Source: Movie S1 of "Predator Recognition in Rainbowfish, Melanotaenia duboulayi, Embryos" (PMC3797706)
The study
The authors put four-day-old embryos of the rainbowfish Melanotaenia duboulayi, still in the egg, in small petri dishes of synthetic water. They added either plain synthetic water (control), skin extract of conspecifics, or odour of spangled perch (native predator) or goldfish (novel predator), then measured heart rate and hatch time. Eggs were laid on acrylic spawning mops and teased off by hand.

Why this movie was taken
It illustrates the heart rate observation, in which the time for 100 heartbeats was taken twice per egg under a dissection microscope at 40× magnification. The view is a single panel without printed labels, clock or scale bar; no fluorescent marker is described. Four days post fertilization was chosen because heart chamber development and blood pigmentation are readily observed then in a closely related species. The age and cue treatment of the filmed egg, the frame interval and the scale are not stated. It is not stated whether the same egg is shown throughout; position and focus differ between first and last frames.

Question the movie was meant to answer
What heart and blood movement, if any, can be seen in an embryo inside its intact egg, and is it clear enough to count beats?

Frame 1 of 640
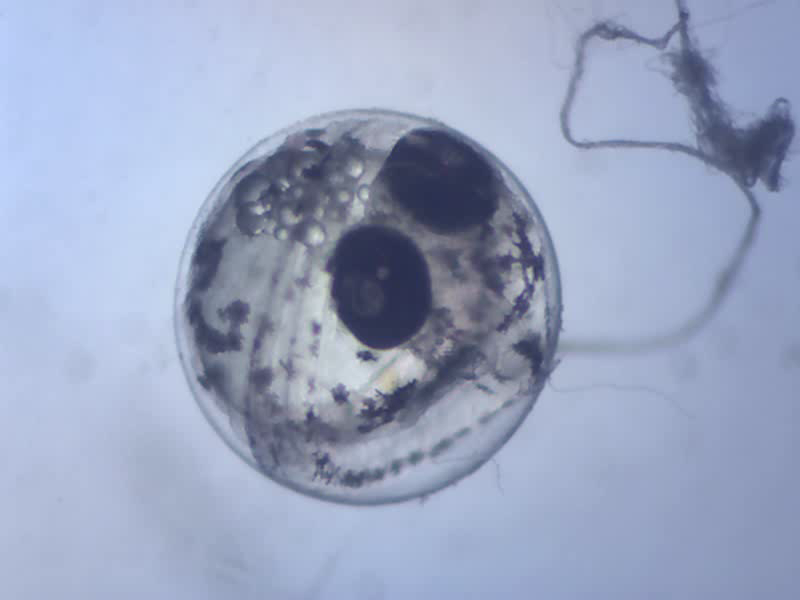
A late rainbowfish embryo lies curled inside its intact chorion, the clear egg envelope, with a long adhesive filament that would normally anchor the egg to plants (here, a spawning mop). Both eyes are densely pigmented, and branched melanophores are spread over the head, body and yolk surface. A dotted row of pigment cells runs along what is probably the tail, bent around beside the head. The refractile spheres clustered near one eye are oil droplets, part of the yolk's energy reserve. This body plan fits an embryo well past organ formation, although its age is not stated.

In teleost embryos, blood drains from the yolk and body into the atrium, passes to the ventricle and leaves toward the gills and trunk, while vessels over the yolk help gather nutrients and oxygen. The heart lies beneath the head, against the yolk. The study asks whether odours crossing the chorion alter its rate, which would imply that the embryo senses predators or injured kin before hatching.

The embryo looks intact, with clear tissue between the pigment cells and no opaque, dying regions. I cannot identify the heart securely: pale streaks beside the nearer eye may be vessels or trunk tissue, and beating or flow can only be judged from later frames.

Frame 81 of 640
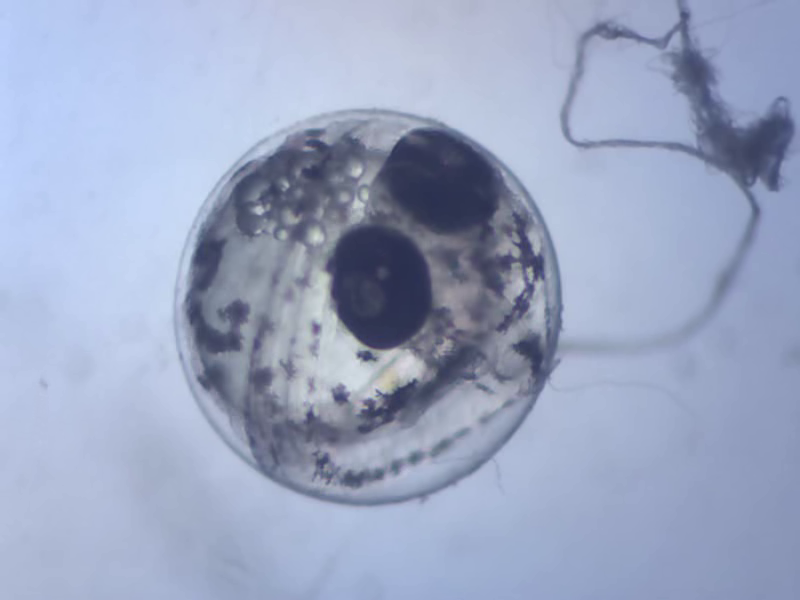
The embryo's heart is beating in a body that is otherwise at rest. In the narrow gap between the oil droplets and the two eyes, under the head and against the yolk, a small patch of pale tissue brightens and darkens about once every eight frames, some ten times in this interval, and the rhythm is even enough to count. A neighbouring patch among the nearest droplets changes at the same rate but out of step, as two chambers filling in turn, or a droplet nudged by one of them, would look. This is where other teleosts carry the heart: in medaka it lies between yolk and embryo (PMC3936829).

Blood is moving too. Fine shading travels along a thin line over the pale yolk, from near the yellowish patch toward the lined tissue beside the nearer eye, and along the yolk rim toward the droplets. These are probably yolk veins returning blood to the heart.

The eyes, curled tail and melanophores keep their positions, with no twitch or pigment transport, so body movement does not hide the beat.

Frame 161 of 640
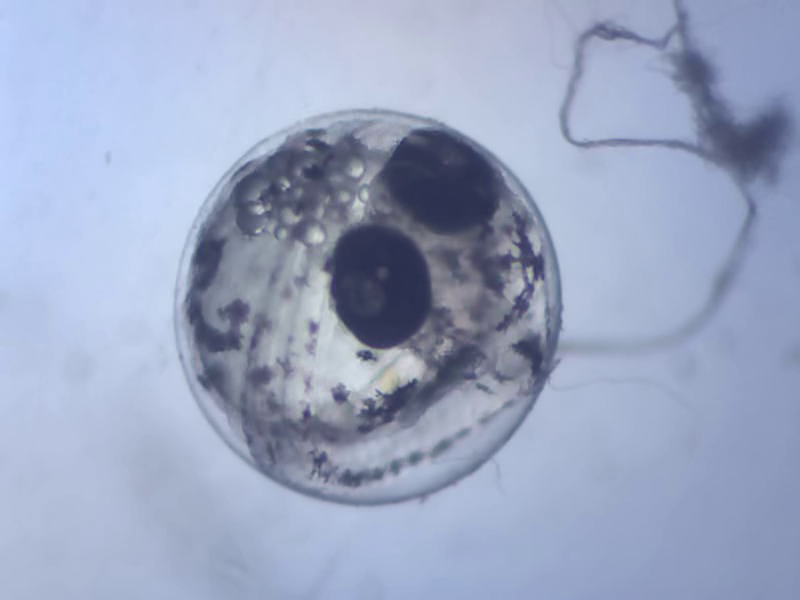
The embryo twitches once in this interval. At about frame 91 the lined band beside the nearer eye, the tail's dotted pigment row and the outer arc of the body blur and shift together, while the chorion and both eyes stay almost still. The band is sharp again within a few frames and settles by about frame 107, displaced by less than one hundredth of the egg's width. Movement of the body inside a still envelope points to a brief contraction of trunk or tail muscle, and the shared jerk suggests that band and dotted row are parts of one curled body. Its cause is not visible; spontaneous movement is the simplest reading.

The heart, in the gap between the droplets and the eyes, keeps its rhythm through the twitch: one beat about every eight frames before, during and after, with no pause or quickening.

Shading continues to travel along the yolk lines toward the lined band and the droplets, as blood in yolk veins would. Outside the egg, the debris-laden end of the filament drifts slightly out of focus; having no muscle, it is probably carried by water movement.

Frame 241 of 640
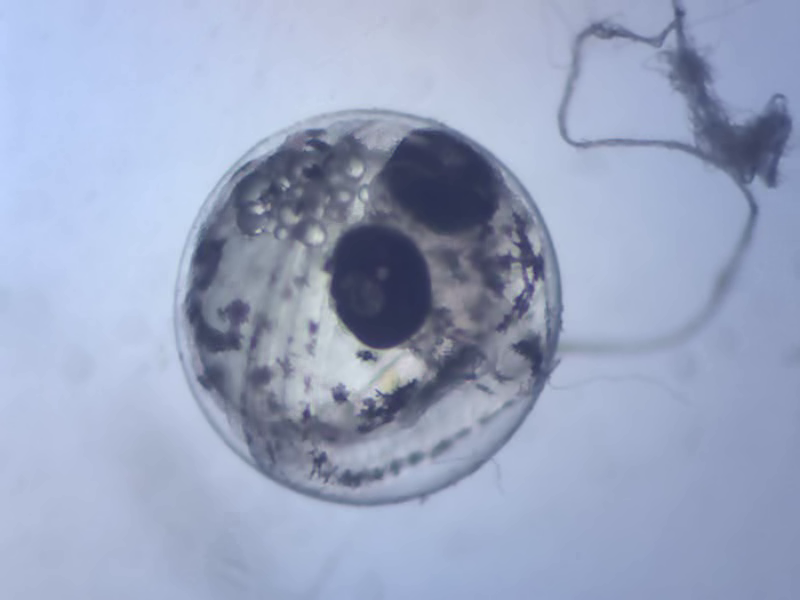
The embryo's body rests while its heart beats steadily. The pulsing tissue between the oil droplets and the eyes still changes about once every eight frames, roughly ten beats in this interval, with no skipped beat. Both eyes, the tail's pigment row and the branched melanophores keep their places, and the lined band stays where the twitch left it.

Such evenness is what a heart paced by its own muscle cells should give. For comparison, late medaka embryos at 26°C beat about 116 times a minute (PMC3936829), but the frame interval here is unknown, so beats per frame cannot become beats per minute.

Blood keeps moving over the yolk toward the lined band and along the yolk rim toward the droplets. Outside the egg, the debris-laden end of the filament returns to focus, mostly by frame 214, then settles. The chorion and embryo stay equally sharp, so the filament has probably drifted back on a weak current, without any push from the embryo.

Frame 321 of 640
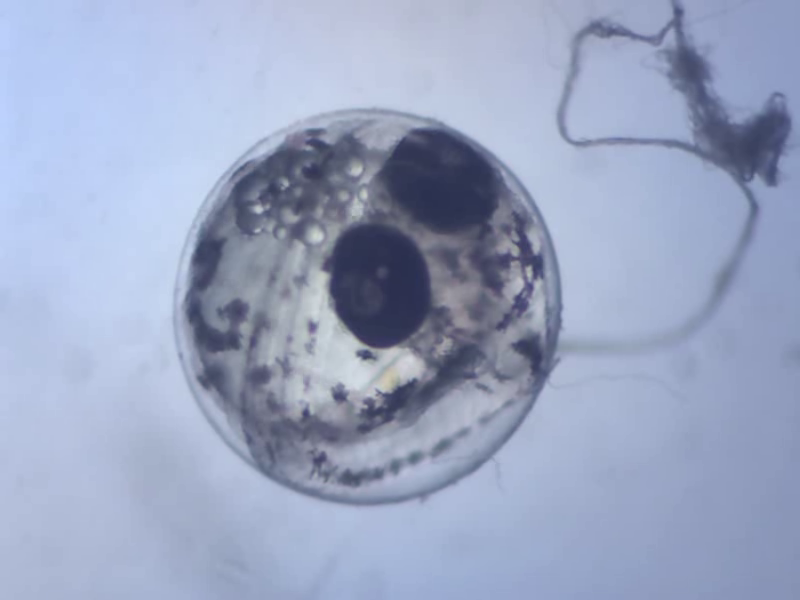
The embryo stays in the same resting posture while its heart keeps the same rhythm. The tissue in the gap between the droplets and the eyes pulses about ten times here, again once about every eight frames, so the rate has not drifted since the start. Both eyes, the curled tail and the dispersed melanophores hold their places apart from small shifts of the whole egg near the end, which suggest that the observer touched the microscope or dish.

The oil droplets keep their order, though those nearest the heart rock very slightly with each beat, as loose yolk contents beside a contracting chamber would.

Shading also keeps travelling along the thin line over the yolk toward the lined band, and along the rim toward the droplets. Its direction does not reverse, which suits veins draining the yolk. Faint shading differences near the eye and beneath it follow no rhythm, so the tissue under the nearer eye is not where the beat shows.

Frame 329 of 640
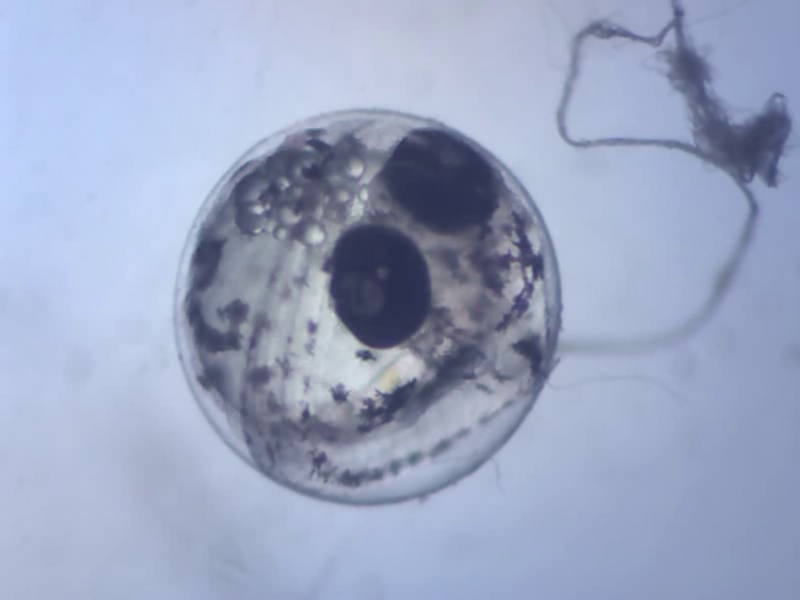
The embryo completes about one heartbeat in this short run. The tissue between the oil droplets and the eyes brightens to a peak near frame 325 and darkens again by frame 329, matching the rhythm of about eight frames per beat seen since the start. The rest of the embryo is still: the eyes, droplets and tail pigment row keep their places, and each melanophore keeps its branched outline, so neither skeletal muscle nor pigment cells visibly respond.

The closely spaced moments show how local the beat is. Neither the tissue beneath the nearer eye nor the faintly pinkish tissue between the eyes and the outer arc of melanophores changes beyond slight flicker. The pinkish tint could come from haemoglobin in head vessels, but thin head tissue seen through scattered pigment could look similar.

One beat is too little to measure a rate; it shows only that the rhythm has continued.

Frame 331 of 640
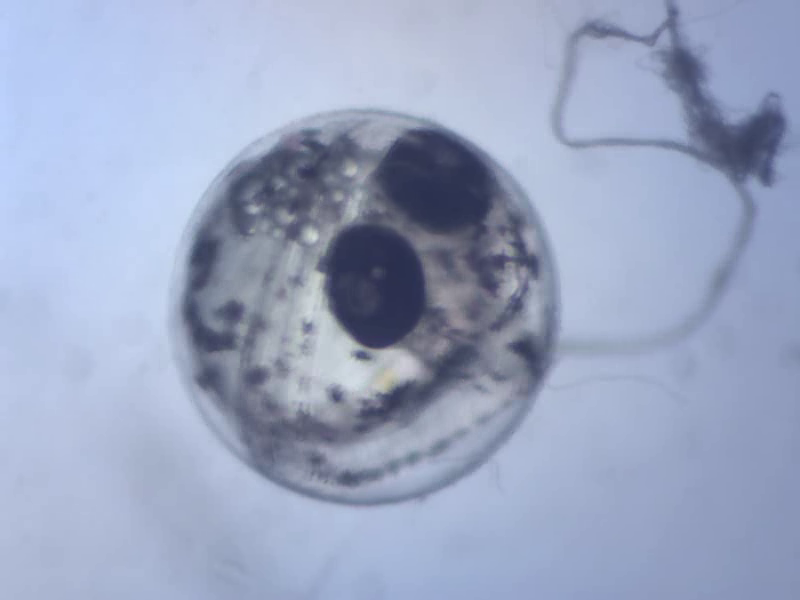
The embryo shows no sign of having moved or changed its pigment over this very short interval; what changed is the depth in focus. The melanophores over the yolk and body, the tail's pigment row, several oil droplets and the chorion's edge all soften together, while the dark nearer eye keeps a fairly clear margin. The egg and its filament also shift slightly the same way, which fits an observer refocusing rather than a twitch. The blurred melanophores have therefore not withdrawn their pigment, which in fish usually takes seconds to minutes.

The interval covers only about a quarter of a heartbeat, so the beat cannot be judged within it. The shift and blur also change the brightness of the tissue between the droplets and the eyes, and this change should not be read as a strong contraction. The tissue beside the nearer eye looks slightly pinker, possibly from blood in the head, but it has not pulsed in the steadier stretches.

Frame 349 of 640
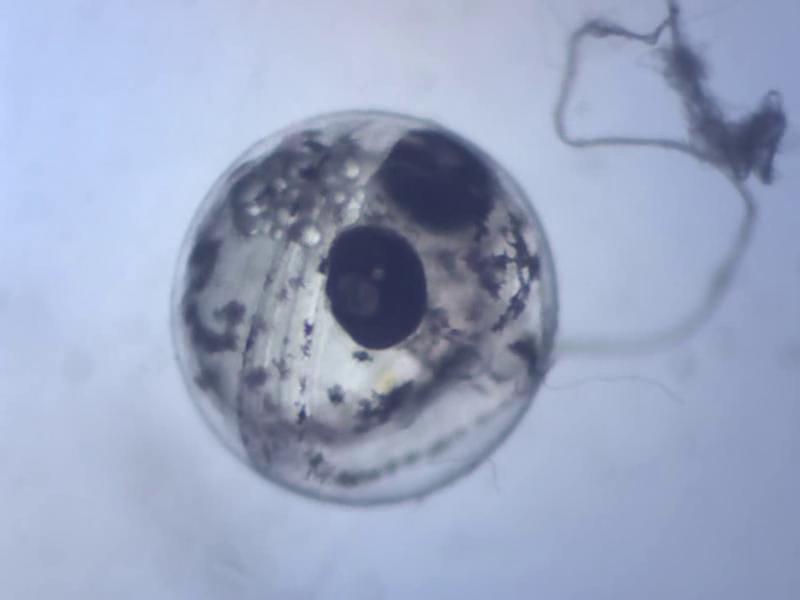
The embryo stays at rest, and the return of sharp melanophores along the pale tissue beside the nearer eye confirms that they had only gone out of focus. Their small branched outlines reappear by frame 334, in the same places, and then hold; pigment transport would normally be more gradual.

The new plane shows that this pale tissue is a long, gently curved band with parallel lengthwise lines and rows of melanophores. This suits a folded trunk or tail, as its jerk together with the dotted row near frame 91 already suggested; the lines may be edges of muscle, notochord or fin fold. The dotted row nearer the chorion stays softer, so that part of the curled body lies at another depth.

The heart is still beating in this plane: once focus settles, the tissue between the droplets and the eyes goes through about two cycles at the earlier rhythm. The band and the pinkish tissue beside the eye do not pulse.

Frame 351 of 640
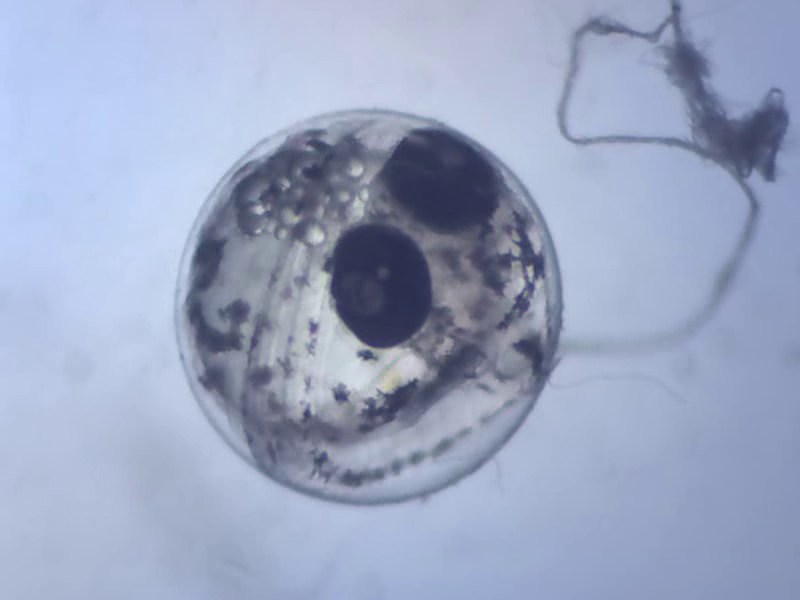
The embryo shows no movement of its own here. The focus has stepped back toward the dotted pigment row and the melanophores below the nearer eye, both sharper now, while the lengthwise lines of the pale band soften. The egg and its filament also shift slightly together, as in the earlier refocusing, so neither a twitch nor pigment transport is needed to explain the change.

This strengthens the layered picture: the lined band, probably folded trunk or tail, lies at a different depth from the dotted row and from the pigment over the dark band beneath the eye. Several oil droplets also regain clearer rims.

Beside the small yellowish patch below the eye, a faint oblique line has become visible. It could be a vessel wall, the edge of the pericardial cavity or simply a tissue fold. The patch itself might be yellow pigment cells. Because the line appears with the focus change, it is not evidence of a contraction, and no blood flow can be followed.

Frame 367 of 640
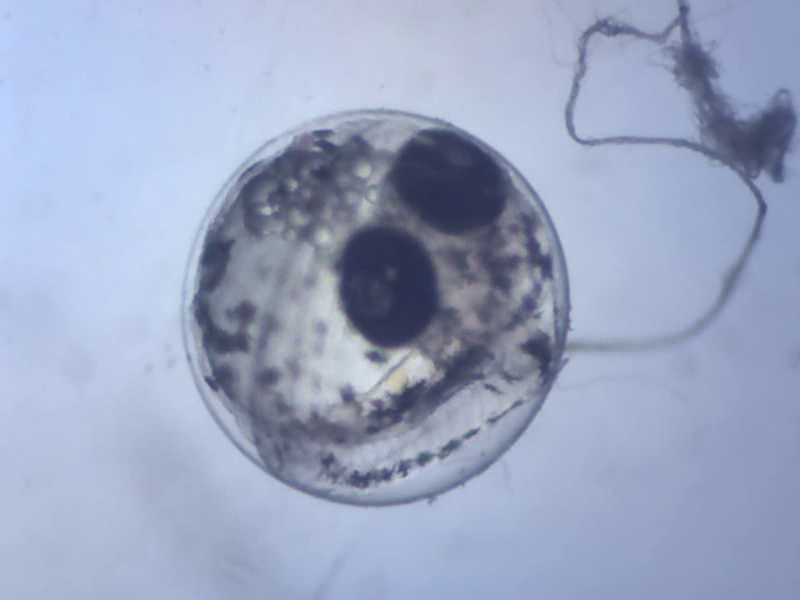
The embryo remains at rest while the observer focuses steadily through it. Melanophores on the lined band and the outer arc of the head blur progressively while keeping their arrangement, and the tail's dotted row resolves into separate pigment cells. The two sets therefore lie at different depths, and the gradual blur is not pigment gathering inside the cells.

Below the nearer eye, the oblique line sharpens into a narrow, straight structure ending beside the yellowish patch. Its fixed place relative to the patch and eye makes it a real feature, perhaps the edge of a body cavity, a fin or a tissue fold. The patch, now more compact, could be yellow pigment cells or possibly bile in a gall bladder. The line neither widens nor bends with the heartbeat.

The heart continues at about eight frames per beat between the droplets and the eyes, with about two beats here, though blur makes its changes weaker. Flow over the yolk is hard to follow while the focus moves.

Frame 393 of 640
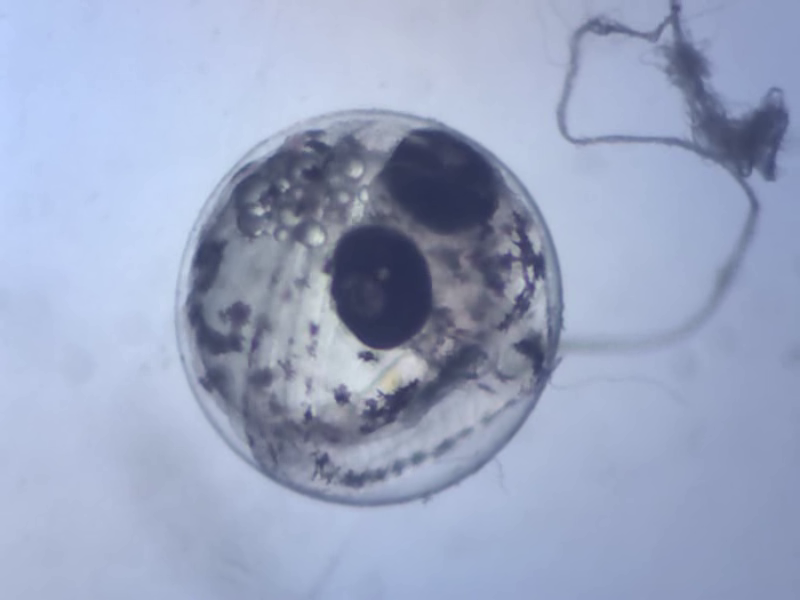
The embryo stays at rest. After a brief further loss of detail near frame 371, the observer refocuses the other way, and the melanophores return with their earlier branched outlines. Those on the lined band and along the outer arc of the head sharpen steadily up to the current frame, while the tail's dotted row softens. This reversal, with each pigment cell back in its place, supports a curled body stacked in layers and argues against pigment moving within the cells.

Many oil droplets regain clear rims along with the band's melanophores, so they probably lie at a similar depth.

The oblique line below the nearer eye loses its crisp edge but stays beside the yellowish patch, so its softening needs no contraction or change in blood filling. The heart, between the droplets and the eyes, shows about three beats at the same spacing as before, less distinctly than in steady focus. That spacing indicates that refocusing hid detail without any change in the embryo's rhythm.

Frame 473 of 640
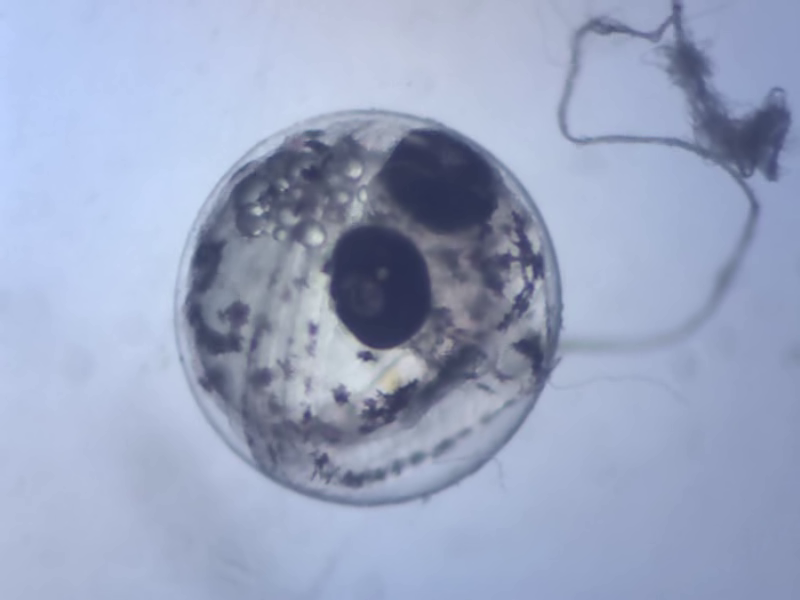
The embryo's body keeps resting while its heart beats about ten times, still once about every eight frames. Focus settles early in this stretch, and the tissue between the oil droplets and the eyes again brightens and darkens evenly; by the end the beat is as clear as before refocusing. There is no sign that the rhythm has slowed or quickened.

Blood flow over the yolk is again measurable. Shading travels along the thin line from near the yellowish patch toward the lined band, and along the yolk rim toward the droplets. Flow in the same direction as at the start, after two changes of focus, suggests real vessels, probably veins carrying blood back to the heart.

The oblique line and the pale tissue around the patch vary only slightly in clarity and do not follow the beat. A faint pinkish tint among the droplets could be haemoglobin near the heart, but it is close to the level of flicker. The melanophores on the lined band and outer head stay branched.

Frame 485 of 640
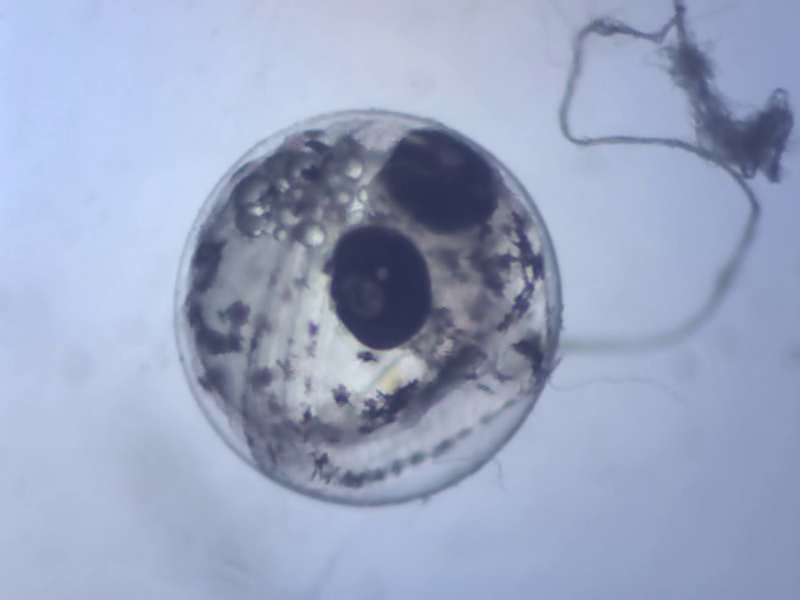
The embryo's heart goes through about one and a half beats in this short run, at the spacing seen before, in the tissue between the oil droplets and the eyes. Everything else stays at rest: the eyes, droplets, lined band and tail pigment row hold their places, and the melanophores stay branched. Only the debris-laden end of the filament shifts slightly while the chorion stays still, which again fits a weak current.

The oblique line and the tissue around the yellowish patch keep the same outline, which makes the line a poor candidate for a pulsing vessel; the vessels that do show flow are the thin line over the pale yolk and the yolk rim. The pinkish tint at the outer edge of the oil droplets varies in strength without a clear rhythm. It could be blood passing near the heart, or only tissue colour.

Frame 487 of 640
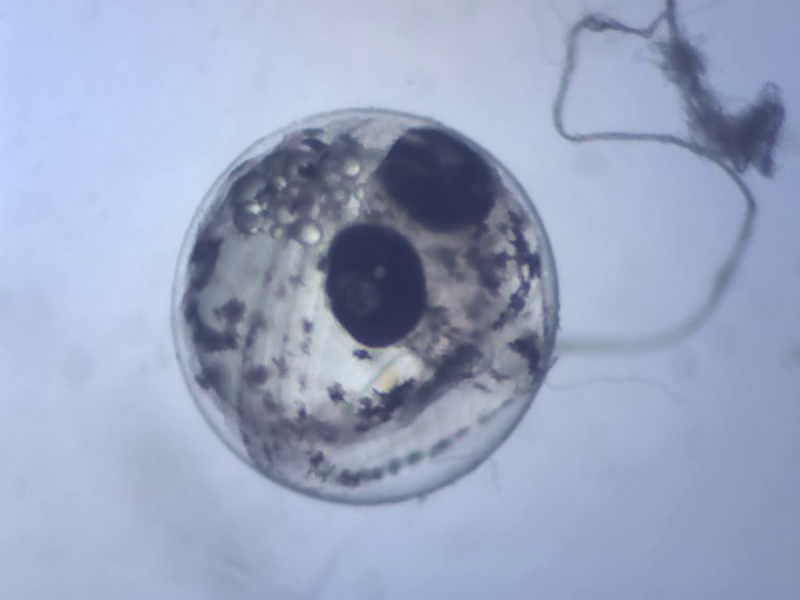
The embryo shows no clear movement of its own; the whole egg is jogged by about one hundredth of its width, carrying the chorion, eyes, oil droplets, pigment cells and filament in the same direction. The debris-laden far part of the filament moves farther than the egg, as expected if a small nudge or current swings this passive tether.

The oil droplets and lined band move a little more than the two eyes and the tail's dotted row. A slight roll of the egg would produce this, because structures at different depths shift by different amounts. The pattern differs from the twitch near frame 91, when the body jerked inside a still chorion, so muscle activity is not needed to explain it.

The oblique line and yellowish patch travel with their surroundings and keep their shape, so this shift is not a heartbeat. The two moments cover only a quarter of a beat, so the jog's effect on the heart cannot be judged from them.

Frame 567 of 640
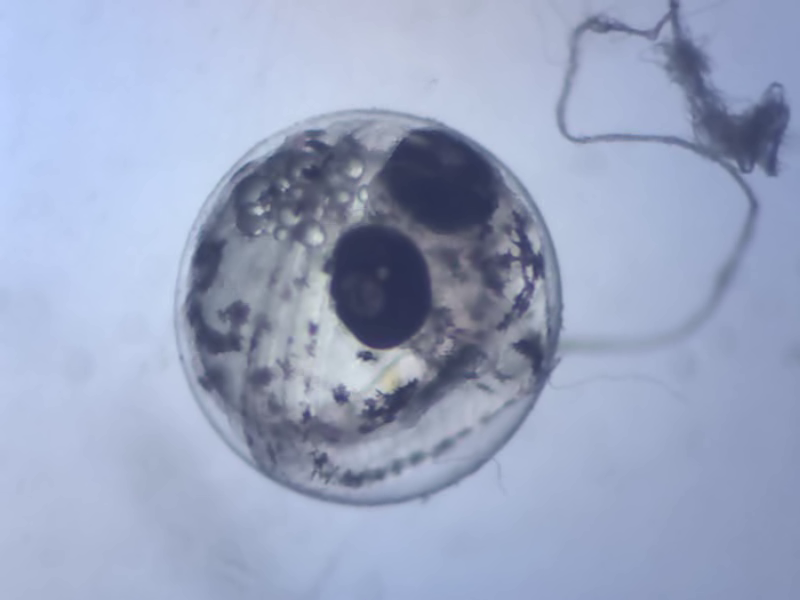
The embryo returns to rest after the jog, and its heart carries on at an unchanged rhythm. By about frame 495 the eyes, oil droplets, lined band and tail row are back close to where they were before, so the egg sprang back and was not left in a new position. This elastic return fits a brief knock to the dish or egg better than a muscle twitch, and no body bend is seen.

The tissue between the droplets and the eyes then pulses about ten times, once every eight frames. The first clear beat after the jog falls about where the earlier rhythm predicts, so the disturbance caused no visible pause, slowing or quickening. Fish embryos can change heart rate when disturbed, but this mild knock did not do so visibly.

Blood continues to travel over the yolk toward the lined band and along the rim toward the droplets. The melanophores, the yellowish patch and the pale tissue next to it look slightly crisper but show no beat of their own.

